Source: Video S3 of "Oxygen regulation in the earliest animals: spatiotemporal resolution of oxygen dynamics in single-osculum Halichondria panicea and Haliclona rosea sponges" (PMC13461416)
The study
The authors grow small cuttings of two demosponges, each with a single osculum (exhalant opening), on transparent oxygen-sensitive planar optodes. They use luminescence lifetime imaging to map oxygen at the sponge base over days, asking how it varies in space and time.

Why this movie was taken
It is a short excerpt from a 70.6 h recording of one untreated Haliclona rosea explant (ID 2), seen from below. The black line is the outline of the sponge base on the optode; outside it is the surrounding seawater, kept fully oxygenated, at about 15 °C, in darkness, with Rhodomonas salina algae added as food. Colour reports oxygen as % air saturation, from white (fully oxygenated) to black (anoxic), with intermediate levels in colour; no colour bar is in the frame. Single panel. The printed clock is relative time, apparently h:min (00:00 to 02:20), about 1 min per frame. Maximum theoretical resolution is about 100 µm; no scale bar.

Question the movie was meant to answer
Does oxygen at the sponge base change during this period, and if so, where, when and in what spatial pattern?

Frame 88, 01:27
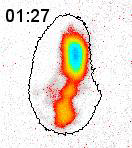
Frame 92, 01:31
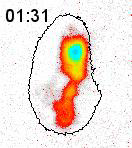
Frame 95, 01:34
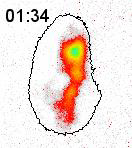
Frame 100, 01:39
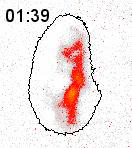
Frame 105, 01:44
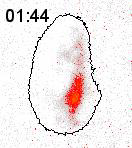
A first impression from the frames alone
The most depleted tissue becomes better oxygenated than the rim around it. Seen in frames: the narrow-end core is the lowest site at 01:28, yet by 01:39 a mildly depleted gap lies almost exactly there, bordered by more depleted tissue. Established: passive diffusion from the margins can erase a minimum but cannot turn it into a local maximum. Inference: oxygen arrives from above the sensor plane, probably through a reopened canal at this point. The deepest site may therefore be a canal endpoint that suffers most when closed and gains most when open.

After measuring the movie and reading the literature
Sponge's most oxygen-starved spot overtakes its surroundings
In one recovery from low oxygen, filmed in one sponge, the spot that had been lowest rose within about ten minutes to become a small island richer in oxygen than the tissue around it, which points to oxygen being resupplied there locally rather than only seeping in from the edges.

In one recovery, in one Haliclona rosea explant, the most depleted spot in the narrow end briefly became better oxygenated than the tissue immediately around it. At 01:28-01:29 the core stood near 25% air saturation, with 30-40% around it. From about 01:39 an island of higher oxygen sat within 1-2 pixels of the old minimum, peaked 4.3% above its lowest boundary at 01:41, and faded by about 01:47. The raw green channel shows it in 4 of 4 separate time blocks, and 300 noise simulations produced none as strong. It is about 0.5 mm across, its border is a hook of lagging tissue rather than an even ring, and single noisy frames do not close it on every side.

What cannot be tested comes next: there is no record of flow, osculum or anatomy, so the canal and the direction of supply are open. The main physical argument holds without them. At a local maximum, diffusion along the base carries oxygen away, yet oxygen kept rising, so local supply must exceed local respiration. With an assumed tissue diffusion coefficient, the core's net balance turns from about -8 to about +10% per minute while the surroundings stay near zero. If lateral diffusion is ignored, the core's rate is no higher than the ring's after 01:41, so the size of this excess depends on that assumption.

Models with uniformly returning supply gave no inversion when respiration was uniform or mapped at onset. A respiration map fitted to the recovery itself followed the block fairly well and gave a weak, late island, at most 1.1%. Fixed unevenness may therefore contribute. It does not readily explain why the east strip was richer than the core at onset and poorer in recovery. Uneven return of ventilation fits best: the depletion drifts east, leaving the east strip last, while a western arm lags about two minutes.

The switch to a closed maximum appears in 0 of 2 other movies of the same animal. In Video 2 the site moves from 4% below to 3% above its ring mean without forming an island; Video 1 does not test it. At another Video 2 site, oxygen rebounds by 20% and 12% in single minutes while the sponge is losing oxygen, which is consistent with brief local resupply.

The paper shows this event in Figure 2A but misses the peak of the inversion, and attributes moving depletion to local loss of ventilation. Figure 2B shows a similar split core in another species. What remains new is the measured order reversal, seen once. The remaining events of the recording and registered anatomy would decide whether this site is special.

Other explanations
1. Passive diffusion with uniform tissue: prominence 0 at D = 0, 2, 6, 10. <3%.
2. Static uneven respiration or thickness under uniformly returning supply (the reader's refutation test). Test run, not a clean exclusion. Onset-fitted map: prominence 0. Recovery-fitted map: up to 1.1 at D = 0 (1.1 against 1.6 observed at f106, 0.8 against 3.9 at f102), at most 0.3 for D >= 2, with overall rms 2.4-3.0, better than uniform respiration (5.1-7.7). East tissue was richer than the core at onset (80 against 74) and poorer in recovery (81 against 89), which a fixed map explains poorly. Crude 2-D model, one fitting scheme. About 17%, and probably a contributor in the west and southwest.
3. Travelling wave alone: explains the east strip, not the west arm that recovers 2 frames later than the core. It is part of the best explanation.
4. Single canal above the core: a special case of the best explanation, 15-20%; permitted, not needed.
5. Noise, JPEG, colour-map or frame artefact: raw channel and null speak against it. <3%.
6. Water leaking under the base, or a local drop in respiration: not testable here; about 8%.

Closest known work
Nearest paper opened: PMC13461416 (source). Same: the event, and the idea of local, mobile ventilation loss; Figure 2B shows a depleted core split by oxygenated lanes in another species. Left as new: measured order reversal at one site (lowest at 01:28, closed local maximum at 01:39-01:47).
PMC4237394 (opened by keyword, Tethya wilhelma): cells that open and close chamber outlets, local flow, contraction; a possible means, no oxygen maps in the passages read.
PMC4070664 (opened by keyword, burrow oxygen review): advective flushing moves solutes faster than diffusion, imaged with optodes; same physics, different system.
PMC11883242, PMC9287330 (not opened; abstract openings seen): contraction control in Ephydatia.
Kumala et al. 2021 and Schläppy et al. 2010b, cited by the source for heterogeneous sponge oxygen, were not returned by my searches and were not checked; they could contain similar cases.

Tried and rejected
Noise and smoothing artefact (raw channel and 300-run null); repeated or misordered frames; uniform diffusion and onset-fitted static respiration; recurrence of a closed minimum-to-maximum switch in Videos 1 and 2 (0 of 2). Misordered frames as the cause of the Video 2 flicker at 05:23-05:28: other sites fall almost without interruption and no misordering was detected. Corrected from my first draft: I had said the Video 2 site did not lead its neighbours; it ends 3% above its ring mean, without a closed maximum.

